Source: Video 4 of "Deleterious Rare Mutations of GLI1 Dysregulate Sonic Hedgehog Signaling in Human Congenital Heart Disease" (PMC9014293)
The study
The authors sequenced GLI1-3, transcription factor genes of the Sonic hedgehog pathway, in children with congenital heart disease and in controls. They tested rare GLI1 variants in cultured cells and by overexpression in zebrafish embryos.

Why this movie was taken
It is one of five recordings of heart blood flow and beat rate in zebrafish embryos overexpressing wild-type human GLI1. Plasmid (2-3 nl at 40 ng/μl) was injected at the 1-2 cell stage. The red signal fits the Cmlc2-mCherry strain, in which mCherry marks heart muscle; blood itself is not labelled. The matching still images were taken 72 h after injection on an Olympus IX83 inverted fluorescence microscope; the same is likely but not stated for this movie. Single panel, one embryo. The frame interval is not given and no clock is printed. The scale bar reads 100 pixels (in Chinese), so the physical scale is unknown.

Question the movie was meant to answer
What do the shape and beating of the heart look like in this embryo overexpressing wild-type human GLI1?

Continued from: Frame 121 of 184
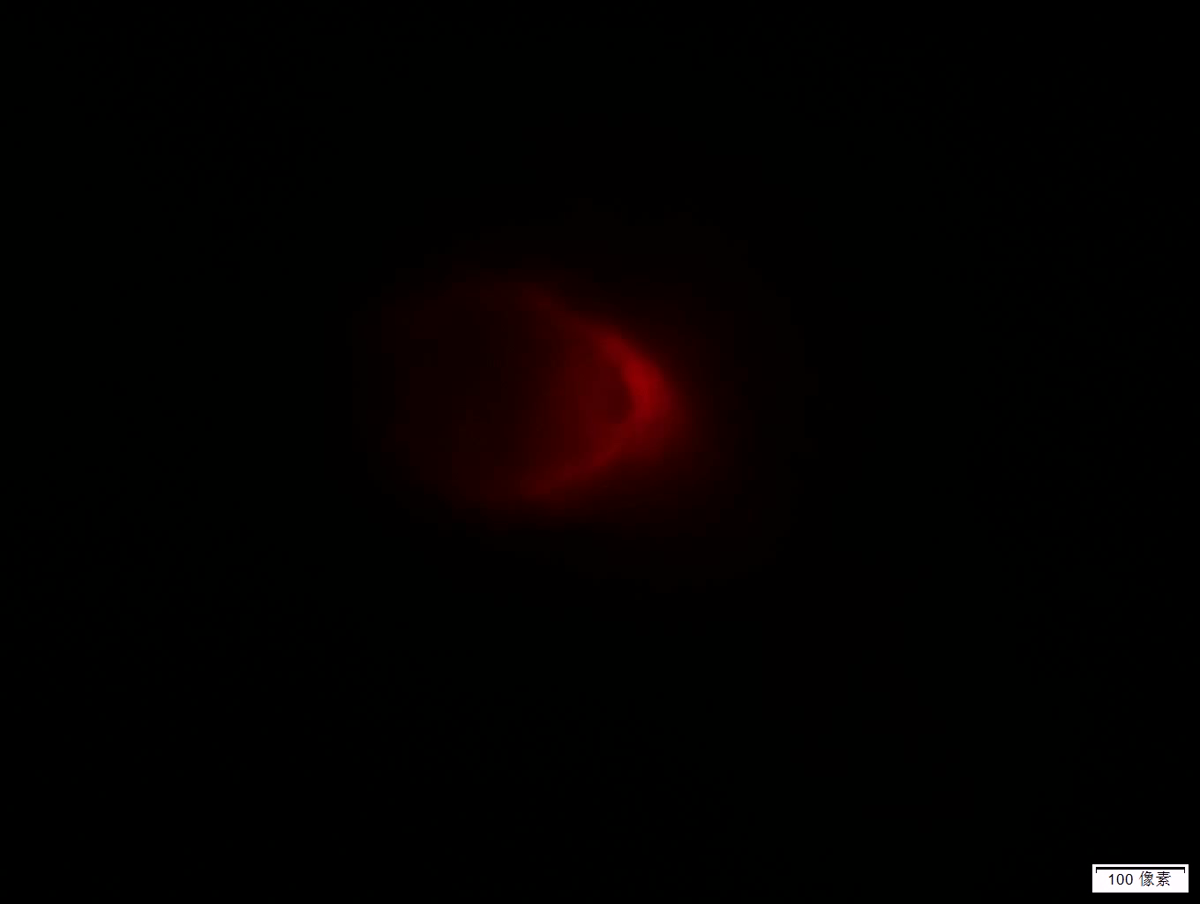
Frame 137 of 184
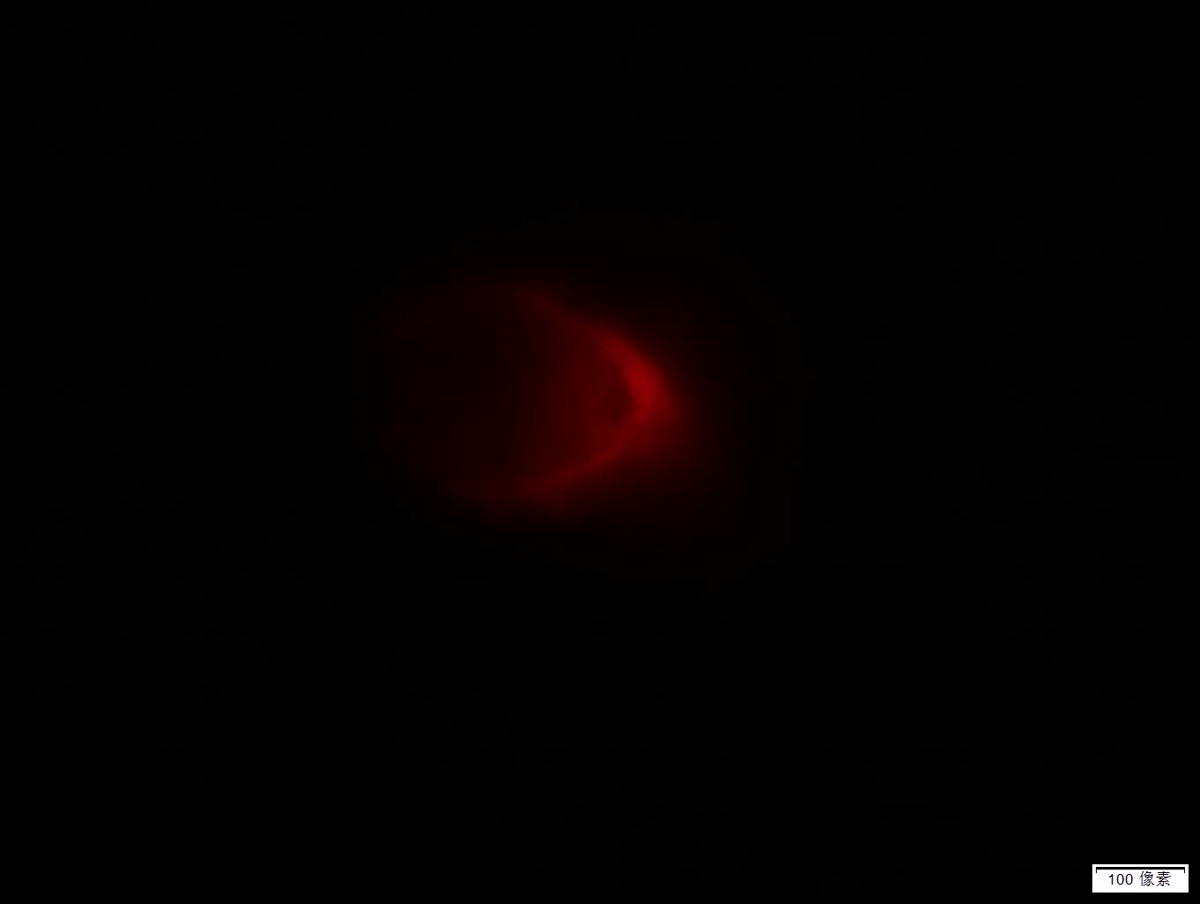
The heart relaxes after the beat at frames 119-120 and then makes another, small in view, at about frame 134. From frame 121 to 124 the mCherry-labelled apex returns inward and then rests, with only flicker to frame 133. At frame 134 the apex moves slightly outward and the fainter sac narrows a little from the weaker-arm side. The same picture is held through frame 136, and by frame 137 the wall is easing back.

The direction, the narrowing sac and the 15-frame spacing all match the earlier beats, so the atrium is probably still driving blood toward the cap. Its size, about a quarter of the clearest beats, is uncertain because the hold can hide the peak. The small movements near frames 74 and 104 also coincided with held pictures, which makes missed peaks likelier than a heart alternating strong and weak beats.

The rhythm continues unbroken, but the true rate and any GLI1 effect stay undetermined.

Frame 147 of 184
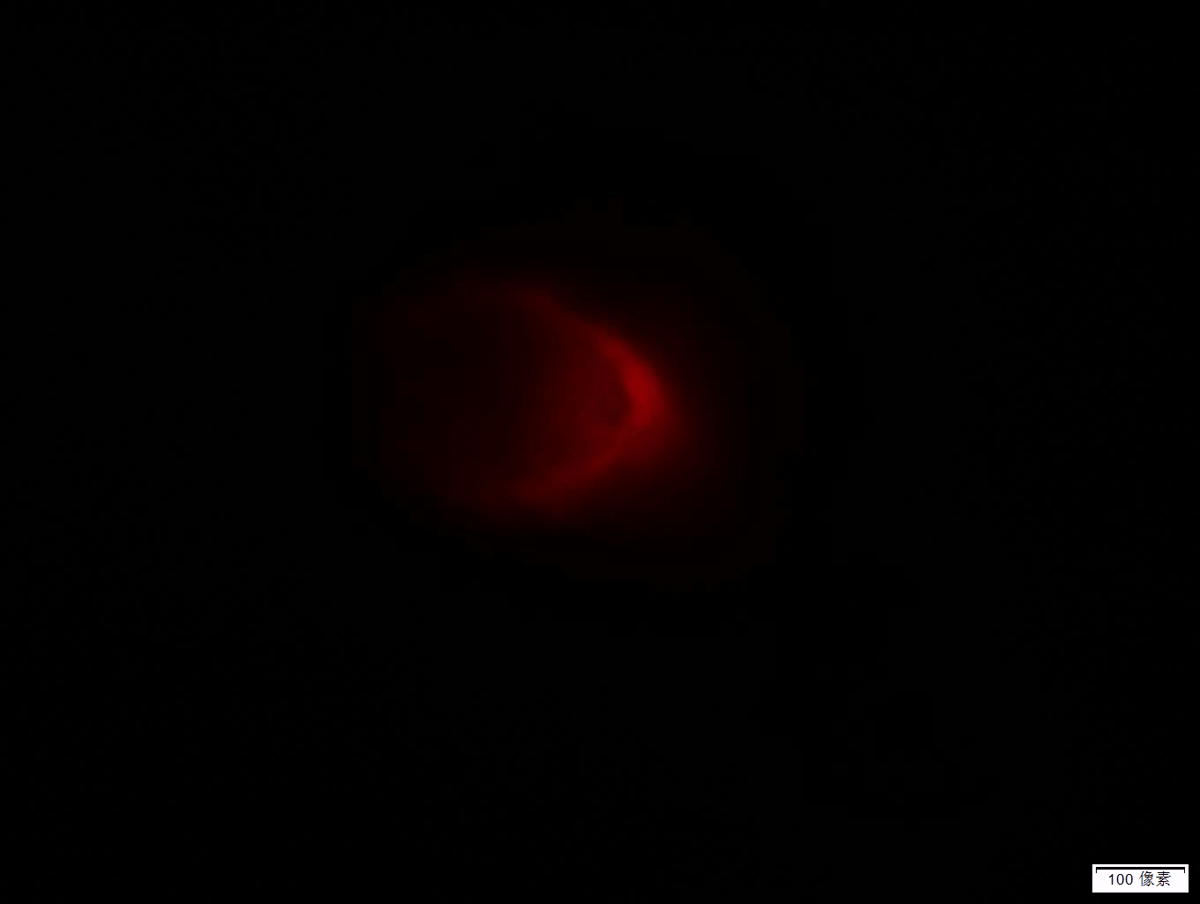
The heart relaxes after the small beat near frame 134 and stays between beats. The mCherry-labelled apex eases inward by about frame 141 and then hardly moves to frame 147. The bend grows rounder, and the fainter sac's wall eases outward at both the weaker-arm side and the far end, so the sac widens slightly. The band does not clearly thicken, and the cardiomyocytes show no convincing shortening.

This is the most even example so far of the slow phase of the cycle: the cap settles while the sac widens. Venous refilling of a relaxed atrium would do this, and so would elastic recovery of the walls. The shifts are small, though their direction repeats after each beat, which argues against random drift of the embryo.

The rest has lasted about 13 frames, so a beat is due near frame 149. The calm gives neither a heart rate nor a GLI1 effect.

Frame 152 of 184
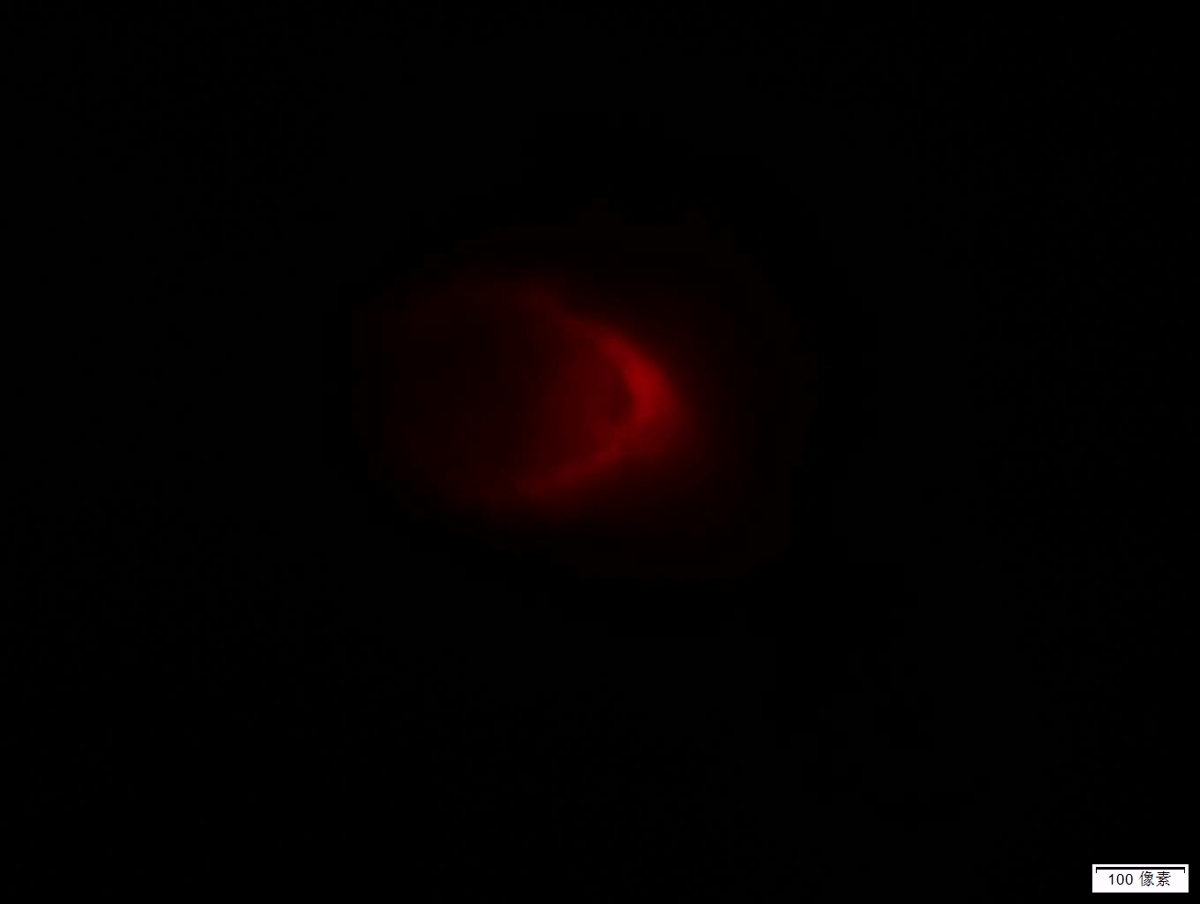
The heart beats again about 15 frames after frame 134, and the order of motion can be followed. At frame 149 the stronger arm pulls in slightly and the weaker arm eases outward. At frame 150 the mCherry-labelled apex and both arms are carried outward together by about 7% of the heart's visible length, while the far end of the fainter sac is drawn inward. At frame 151 the far end has widened again but the apex is still well out. By frame 152 the bend has mostly sprung back and a clearer dark pocket shows inside the apex.

The sac's inflow end leads and the cap is last to return, as at frames 119-120. This fits an atrium squeezing toward the canal and filling the ventricle. The two arms of the cap do not close on each other, so strong ejection by the ventricle is still not shown.

The even spacing with differing snapshots fits one repeating beat caught at different moments. True rate and any GLI1 effect remain unreadable.

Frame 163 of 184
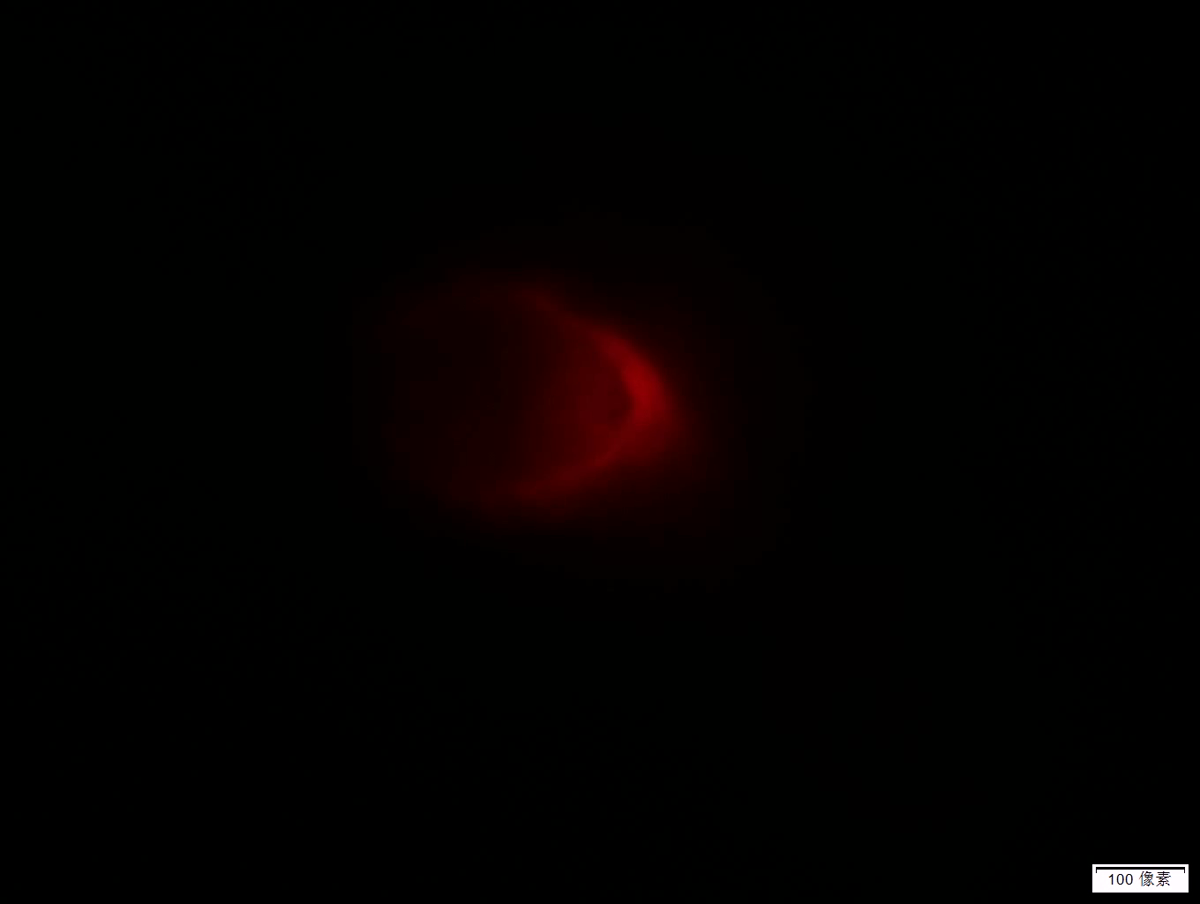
The heart returns to rest after the beat at frame 150, with no abrupt stroke or recoil through frame 163. The mCherry-labelled apex reaches its resting place by about frame 154. Afterward the bend loses its angular set for a smoother curve and the dark pocket inside it grows less distinct. The fainter sac's wall eases outward until about frame 162, so the sac widens slowly while the cap stays still. The arms do not close and the band does not clearly thicken, so no ventricular squeeze or emptying is shown.

The same settling has followed every clear beat, whatever moment of the beat was caught. That ties it to the cycle: relaxation of the muscle, with refilling of the sac, probably the atrium, or elastic recovery of its wall.

About 13 frames have passed since the last peak and the next beat is due near frame 164-165. The calm is no evidence of arrest or of a GLI1 effect.

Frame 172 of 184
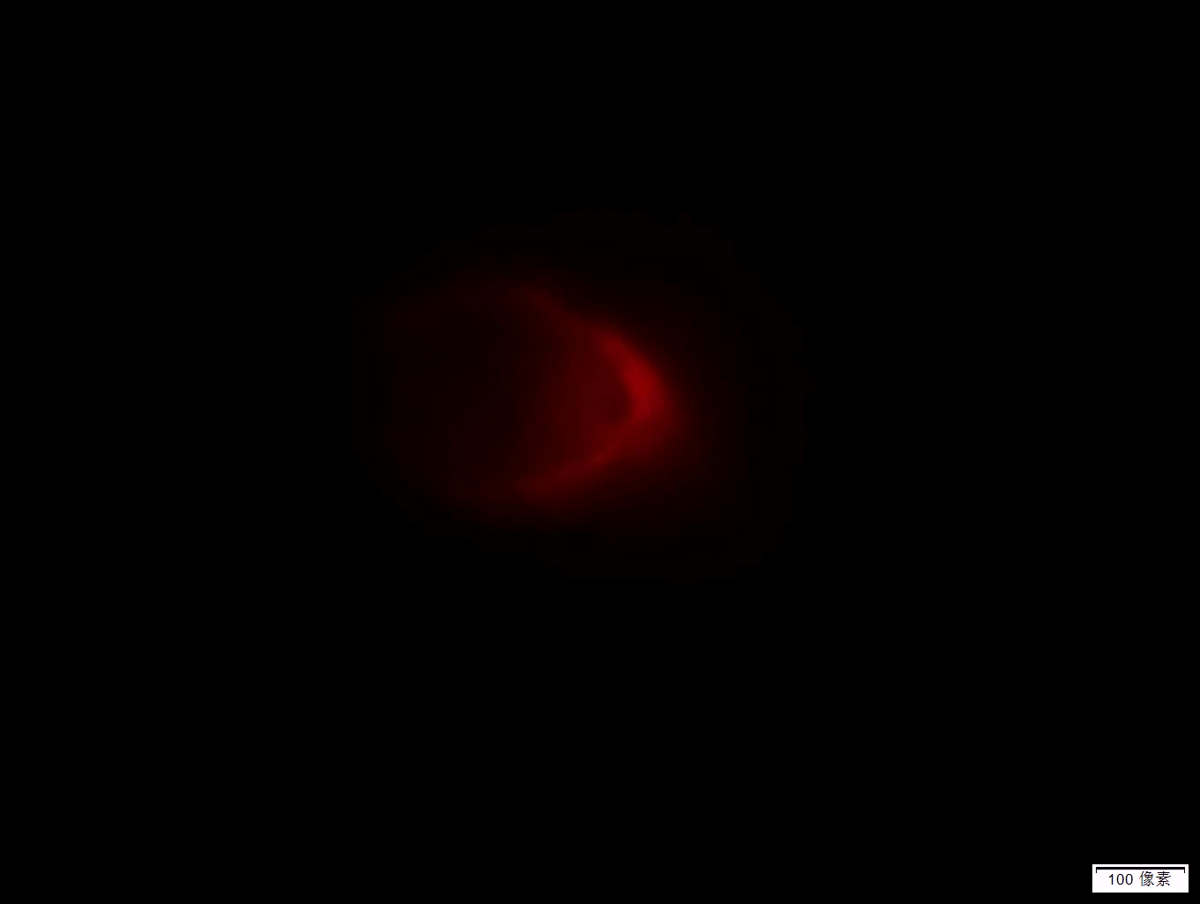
The heart makes a full beat at frame 164, on schedule, and then relaxes. In one step the mCherry-labelled apex moves outward by about 5-6% of the heart's visible length, the bend looks rounder, and the fainter sac narrows strongly as its wall on the weaker-arm side moves inward. The same picture is held through frame 165. By frame 166 most of the motion has reversed, and the slightly angular bend settles toward rest by frame 172.

The sac's narrowing is among the clearest so far and its far end has already widened, so this picture probably shows the end of the atrial squeeze with the cap filled, as at frames 29 and 120. The cap's arms do not close together afterward, so ventricular ejection is not resolved.

The interval since frame 150 is again about 15 frames, which makes the even rhythm secure in frames. How fast that is, and whether excess GLI1 changes it, cannot be read here.

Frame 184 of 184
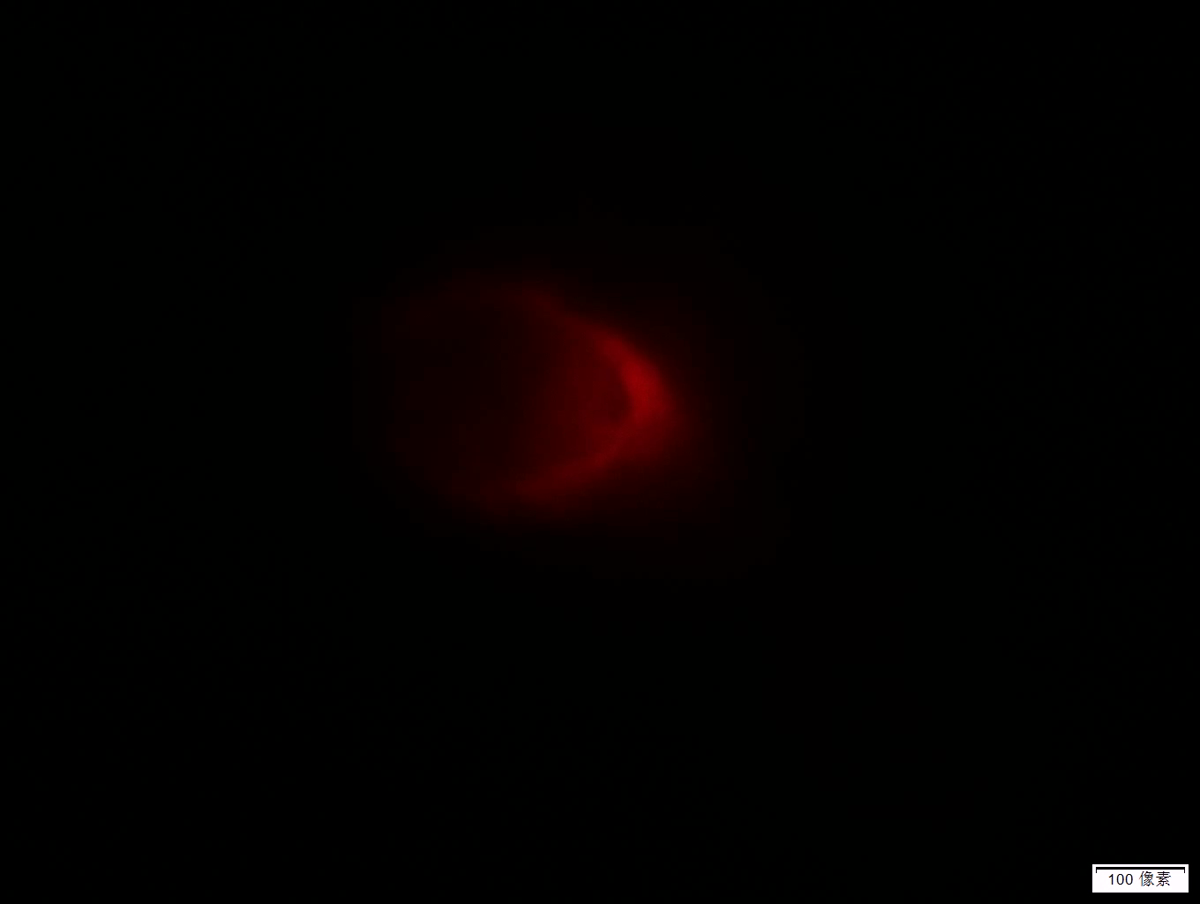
The heart beats once more on the 15-frame schedule. The wall is quiet to frame 177. At frame 178 the mCherry-labelled apex and both arms are carried outward together and the far end of the fainter sac is drawn inward, as at frames 42 and 150; the picture is held through frame 179. By frame 180 the bend has sprung most of the way back, and to frame 184 it settles with a clear dark pocket inside the apex. The sac narrows as the cap widens, so the atrium is probably pushing blood toward the ventricle, with a shift of the whole heart added.

Over the whole recording, this embryo overexpressing wild-type GLI1 has a large faint sac and a smaller bright cap that move through the same sequence twelve times, near every fifteenth frame. The beat is regular and the sac appears to drive it. The cap shows only a brief pull-in before the squeeze and no clear closing of its arms, so its pumping strength stays unproven. True rate, looping and any cause in GLI1 cannot be read from this movie alone.

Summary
The zebrafish heart pumps when an electrical wave releases calcium in cardiomyocytes, which shorten chamber by chamber and then relax to refill. Here mCherry shows a bright bent cap, probably the ventricle, and behind it a larger, fainter sac, probably the atrium. The same sequence recurs twelve times, near frames 12, 29, 42, 59, 74, 90, 104, 119, 134, 150, 164 and 178, about every 15.1 frames. The cap first pulls in briefly (clearest at frames 28, 58 and 89). The far end of the sac then draws inward (frames 42, 119, 150 and 178), the sac narrows near the cap as the cap bulges outward by up to 7% of the heart's visible length (frames 29, 59, 90, 120 and 164), and both spring back and settle slowly.

This fits an atrium squeezing from its inflow end and filling the ventricle, though blood is unlabelled and the whole heart also shifts. The small movements at frames 74, 104 and 134 all fall where the recording holds one picture for about three frames, so missed peaks explain them better than alternating strong and weak beats.

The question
The movie answers this partly. For shape, it shows a wide, faint sac joined to a small, bright, blunt cap with a shallow notch between them (frames 1 and 84). Chamber names are probable, and blur hides looping and the canal. For beating, the heart is rhythmic and not arrested, with one cycle every 15.1 frames, but the movie gives no frame interval and so no true rate. The sac's squeeze is visible; strong closing of the cap is not.

The shared caption calls Video S1 normal and Videos S2-S5, this one included, abnormal. The heart in Video S1 has a narrow sac and a thick-walled cap that tightens into a small ring, and it beats every 5.5 frames. Its labelled outline changes by about 26% per beat, against about 7% here. This embryo thus looks dilated at the sac, weaker in its visible squeeze and probably slower. With one embryo of each kind, and an unclear treatment for the normal one, this does not prove that GLI1 is the cause.

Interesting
First, the beat takes 2.7 times as many frames as in Video S1. Both recordings repeat pictures about every ten frames, which suggests the same capture settings; if so, this heart is slow. Cooling, anaesthetic, injection damage or GLI1 could each cause that. Confidence is moderate. In other zebrafish work, loss of Hedgehog signalling slows the heart, while excess Sonic hedgehog adds atrial and ventricular cardiomyocytes without changing the size of the pacemaker-bearing inflow tract (PMC12863301). Timestamped recordings of injected and uninjected siblings at one temperature, with Isl1-positive inflow cardiomyocytes counted, would test it.

Second, the cap narrows in the same frames as the sac widens again, as at frames 30, 44 and 91. Forward ejection with atrial refilling, backflow through the canal, or simple recoil of a displaced heart could do this. The paired motion is fairly certain; its cause is not. Labelled red cells filmed at the canal would separate them.

Third, the cap pulls in one frame before the sac squeezes, as at frames 28, 58 and 89, the reverse of the usual order. It may be a first tug from the atrium, or activation that starts in the ventricle, which has been seen in some caffeine-treated larvae (PMC8771564). Confidence is low. Calcium or voltage imaging of both chambers would show which fires first.

